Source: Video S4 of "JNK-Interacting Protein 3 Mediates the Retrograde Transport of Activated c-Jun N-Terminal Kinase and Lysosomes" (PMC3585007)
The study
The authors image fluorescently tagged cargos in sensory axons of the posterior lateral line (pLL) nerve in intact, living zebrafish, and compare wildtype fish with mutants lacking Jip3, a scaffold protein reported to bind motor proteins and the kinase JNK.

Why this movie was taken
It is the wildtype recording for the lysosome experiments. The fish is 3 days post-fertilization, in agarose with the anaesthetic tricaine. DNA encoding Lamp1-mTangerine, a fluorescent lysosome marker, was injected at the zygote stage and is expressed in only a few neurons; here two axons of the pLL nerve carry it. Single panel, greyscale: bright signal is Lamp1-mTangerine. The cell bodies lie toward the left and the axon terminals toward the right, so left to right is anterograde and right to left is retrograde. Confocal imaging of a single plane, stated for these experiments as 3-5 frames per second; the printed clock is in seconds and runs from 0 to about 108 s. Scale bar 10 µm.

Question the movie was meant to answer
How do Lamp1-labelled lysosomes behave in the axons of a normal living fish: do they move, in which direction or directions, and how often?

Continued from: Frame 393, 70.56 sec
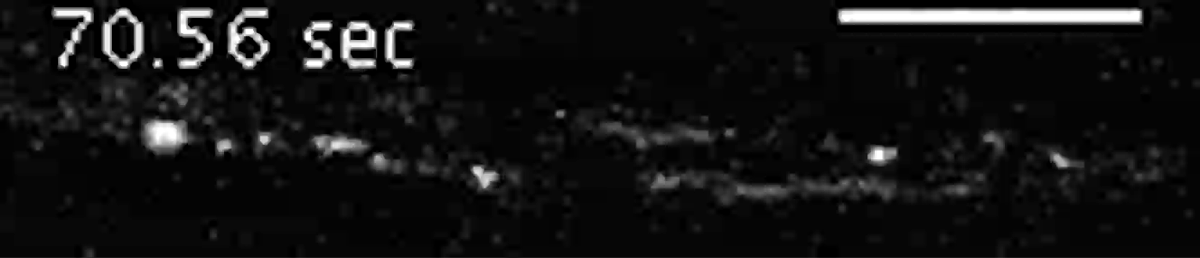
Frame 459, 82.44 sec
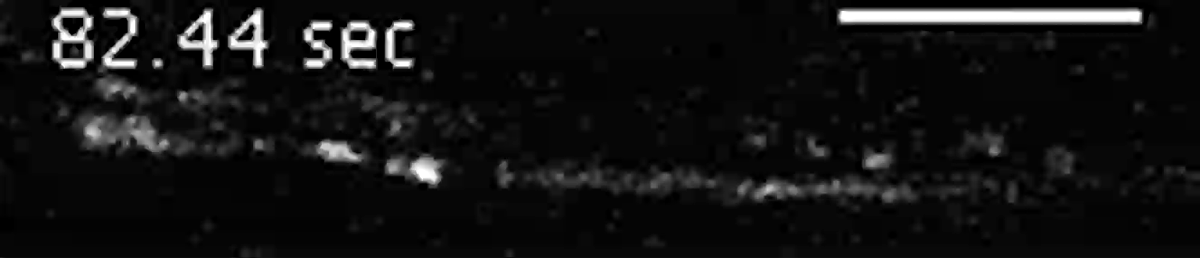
The lysosome nearest the cell bodies loses its partner, so the single rounded profile at 70.56 s probably reflected docking or overlap rather than completed fusion. It creeps inward only about 1 µm by 80 s, then becomes patchy. By 82.44 s one lobe lies over 1 µm ahead of the other, though fission after fusion would look similar.

Behind it, the former follower finally makes sustained retrograde progress, about 2 µm in all: an early step, a slow phase, then nearly 1 µm in the last 2 s. The elongated piece ahead stays put, ruling out drift. Intermittent dynein engagement would explain this.

The thin line's inward tip advances about 5 µm at a steady 0.4 µm/s, far more consistent than its earlier gains and losses. This suggests a motor-drawn tubule or a file of carriers rather than focus alone.

In the upper axon, the freed organelle starts this interval at about 0.9 µm/s, then dims into haze that still shifts inward. The small outward punctum reaches the parked parent by about 72 s, and from 73 s a faint carrier leaves the parent's terminal side and runs about 2 µm farther, probably the same one passing. Faint puncta later move inward past the parent at under 1 µm/s, so it stays parked while traffic goes by both ways.

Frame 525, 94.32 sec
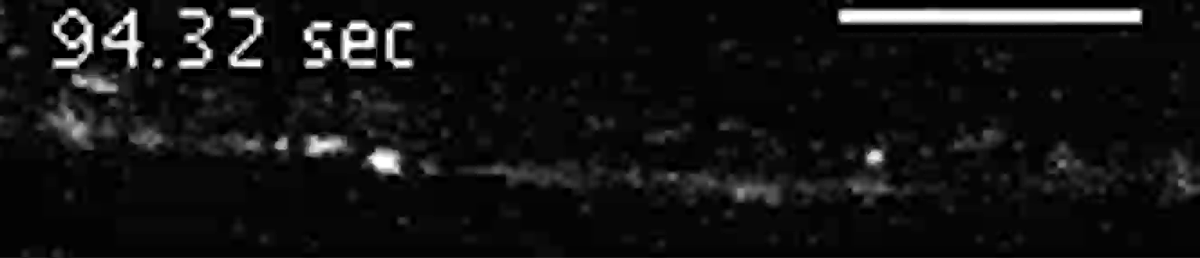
Large lysosomes now take slow steps between long pauses, while small carriers run past them inward. The former follower's inward run continues for about 1 µm until 86.4 s (roughly 0.3 µm/s), then it nearly parks again. A dim punctum just ahead of it moves onto the stationary elongated piece by about 83 s, and a small carrier then leaves that piece's inward side. Another leaves at about 86 s and runs roughly 6 µm at 1 µm/s toward the leading lysosome, so the file of dim puncta there includes moving carriers, probably on dynein. The leading lysosome itself creeps under 1 µm as its signal spreads.

The thin line's inward end loses nearly 3 µm within about 0.7 s at 86 s, while the rest keeps its brightness, then regrows at about 0.3 µm/s. So abrupt a loss does not suit defocus and outpaces any run seen here. Recoil of a stretched tubule, or its tip breaking away, would explain it. One bright spot along the line advances inward at about 0.4 µm/s.

In the upper axon, two faint puncta creep inward on the cell-body side of the parent lysosome, which stays parked, so tissue drift cannot explain these moves. No clear anterograde run appears.

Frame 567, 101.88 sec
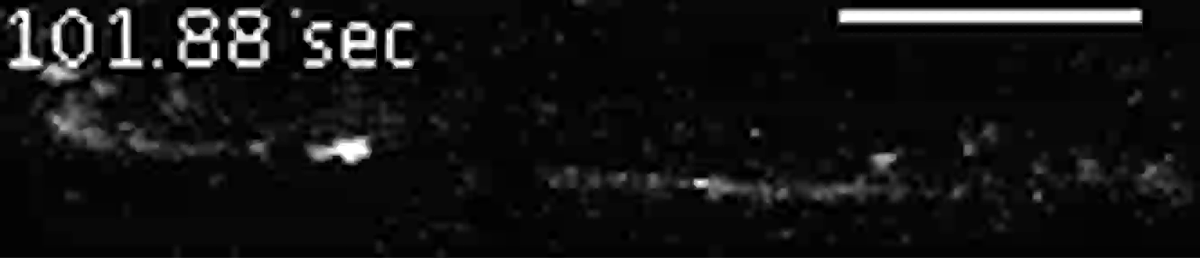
The former follower starts another retrograde step and catches the stationary elongated piece ahead. It stays parked until about 97 s, then covers roughly 1 µm, mostly from 98 to 100.6 s (about 0.4 µm/s), and stops when the two form one bright, lobed profile. The piece's inward edge barely moves, and the upper axon's parent lysosome shows no inward shift, so this is not drift. Probably dynein re-engaged on the follower until it met its neighbour; earlier separations make docking or overlap safer than fusion. From the piece's inward side two small carriers run on at about 1–1.6 µm/s, near 94–96 and 97–98 s.

Near the cell bodies, an elongated upper-axon organelle parts by 96.84 s: its main body creeps inward about 1 µm in all, while a dim rear portion stays behind. Fission, or two overlapping carriers parting, could explain this. The leading lysosome remains diffuse without net travel.

The thin line's inward end creeps forward about 1 µm by 100 s, then loses over 2.5 µm within about 0.7 s at 101.5 s while the rest stays bright. This repeats the earlier sudden loss and again suits tubule recoil or a lost tip better than defocus. A bright spot on the line runs inward at about 0.4 µm/s. No clear anterograde run appears.

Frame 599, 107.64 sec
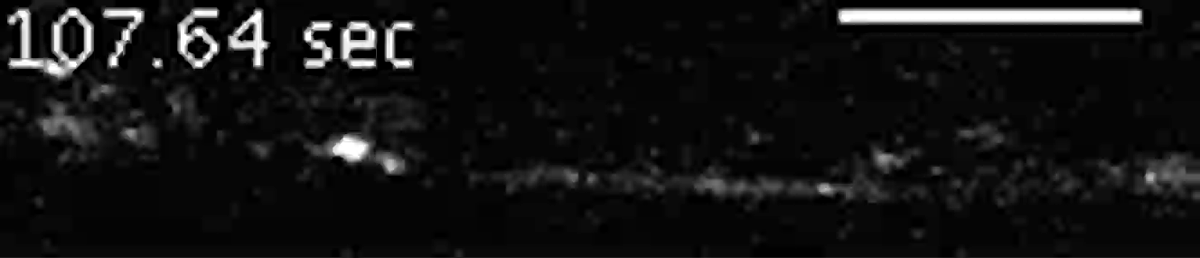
The lysosomes that met in the lower axon are coming apart again, as an outward carrier arrives from the cell-body side. The profile stays lobed until about 104.8 s, then its inward edge pulls back about 0.7 µm. From about 104.4 s a dim punctum runs outward near the cell bodies, passes a parked punctum and covers about 4 µm at 1.5 µm/s, reaching the profile's inward side by 106.6 s. Just then a lobe emerges on the terminal side and moves out about 1 µm. The newcomer would have had to cross much faster to be this lobe, so the lobe is probably the former follower or another passenger, moved by kinesin. The parked punctum and the upper axon's parent lysosome stay put, so drift cannot explain this.

The thin line's faint inward end regains about 1 µm, while the bright spot that ran inward stays put and fades. The leading lysosome remains diffuse.

Over the whole recording, these wildtype axons carry Lamp1 organelles both ways, with more retrograde runs visible, mostly at about 0.4–1.5 µm/s and broken by pauses. Anterograde runs are fewer but recur in both axons, mostly small carriers at about 1–2 µm/s, and many bodies spend long periods parked.

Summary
Sensory axons of the pLL nerve move lysosomes between cell bodies and terminals, probably by dynein inward and kinesin outward, although neither motor is labelled. Retrograde runs appeared within 1.5 s, mostly at 0.4–1.5 µm/s and broken by pauses. The double-lobed lysosome in the lower axon split by about 4 s, and its two parts then kept separate timing.

Anterograde runs began at about 1.7 s and recurred in both axons. The clearest crossed about 25 µm of the lower axon between 8 and 26 s, passing parked lysosomes and an inward-running one. Upper-axon carriers ran outward at 17–25, 35–49, 48–55 and 58–75 s, and opposing carriers passed at 39–40 s. A parked upper-axon body released long extensions by about 37 s and 58 s. After 75 s traffic was mainly retrograde: slow steps by large lysosomes and quicker runs by small carriers, with one outward run at 104–107 s.

The follower, if tracked correctly, netted roughly 10 µm inward in 108 s, about 0.1 µm/s, so pausing governs its progress more than running speed. Many contacts came apart again, favouring docking or overlap over fusion.

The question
Lamp1 organelles move in both directions in these normal axons, and many sit parked for long periods. Retrograde runs predominate, by roughly two to three to one: about ten convincing anterograde runs were visible against some twenty-five retrograde ones. Outward carriers were mostly small and dim, which fits carriers of new Lamp1 described in cultured neurons (PMC11868546), though this movie cannot tell them from small lysosomes.

The movie answers whether they move, and in which directions, clearly. The best evidence is 1.44–6.12 s (retrograde), 8–26 s (anterograde), and 35–49 s (both in one axon). Neighbours that stayed still rule out drift.

Frequency is answered only partly. A single focal plane and overlapping bodies hide starts and stops, and dim carriers may be missed. Two axons in one fish cannot give a reliable rate, and without mutants the movie says nothing about Jip3.

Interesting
1. The upper axon's parked lysosome twice released a thin organelle several micrometres long. Dynein may draw tubules from a held lysosome, perhaps to recycle membrane. In cultured cells with damaged lysosomes, tubules instead grow toward microtubule plus ends and dynein retracts them (PMC11188082). Moderately sure; a file of carriers could look the same. Super-resolution imaging with a lumenal dye alongside Lamp1 would test it, as would acute dynein inhibition.

2. Lysosomes repeatedly met, formed one profile and separated, and small carriers passed parked bodies in both directions. This could be transient docking, kiss-and-run exchange or simple overlap on separate tracks. Sure of the separations, unsure of contact. Photoconverting one partner's Lamp1 and lumenal cargo would show whether material transfers.

3. The thin Lamp1 line in the lower axon grew from about 4 to over 11 µm, its inward end advancing at 0.3–0.4 µm/s and twice losing about 3 µm within a second (86 and 101.5 s). Carriers moved along it both ways and left its tip inward. A tubule under tension that recoils or loses its tip fits best; moderate confidence. Volumetric imaging with a microtubule marker, then correlative electron microscopy, would test this; acidity and cathepsin reporters would show whether it is degradative.

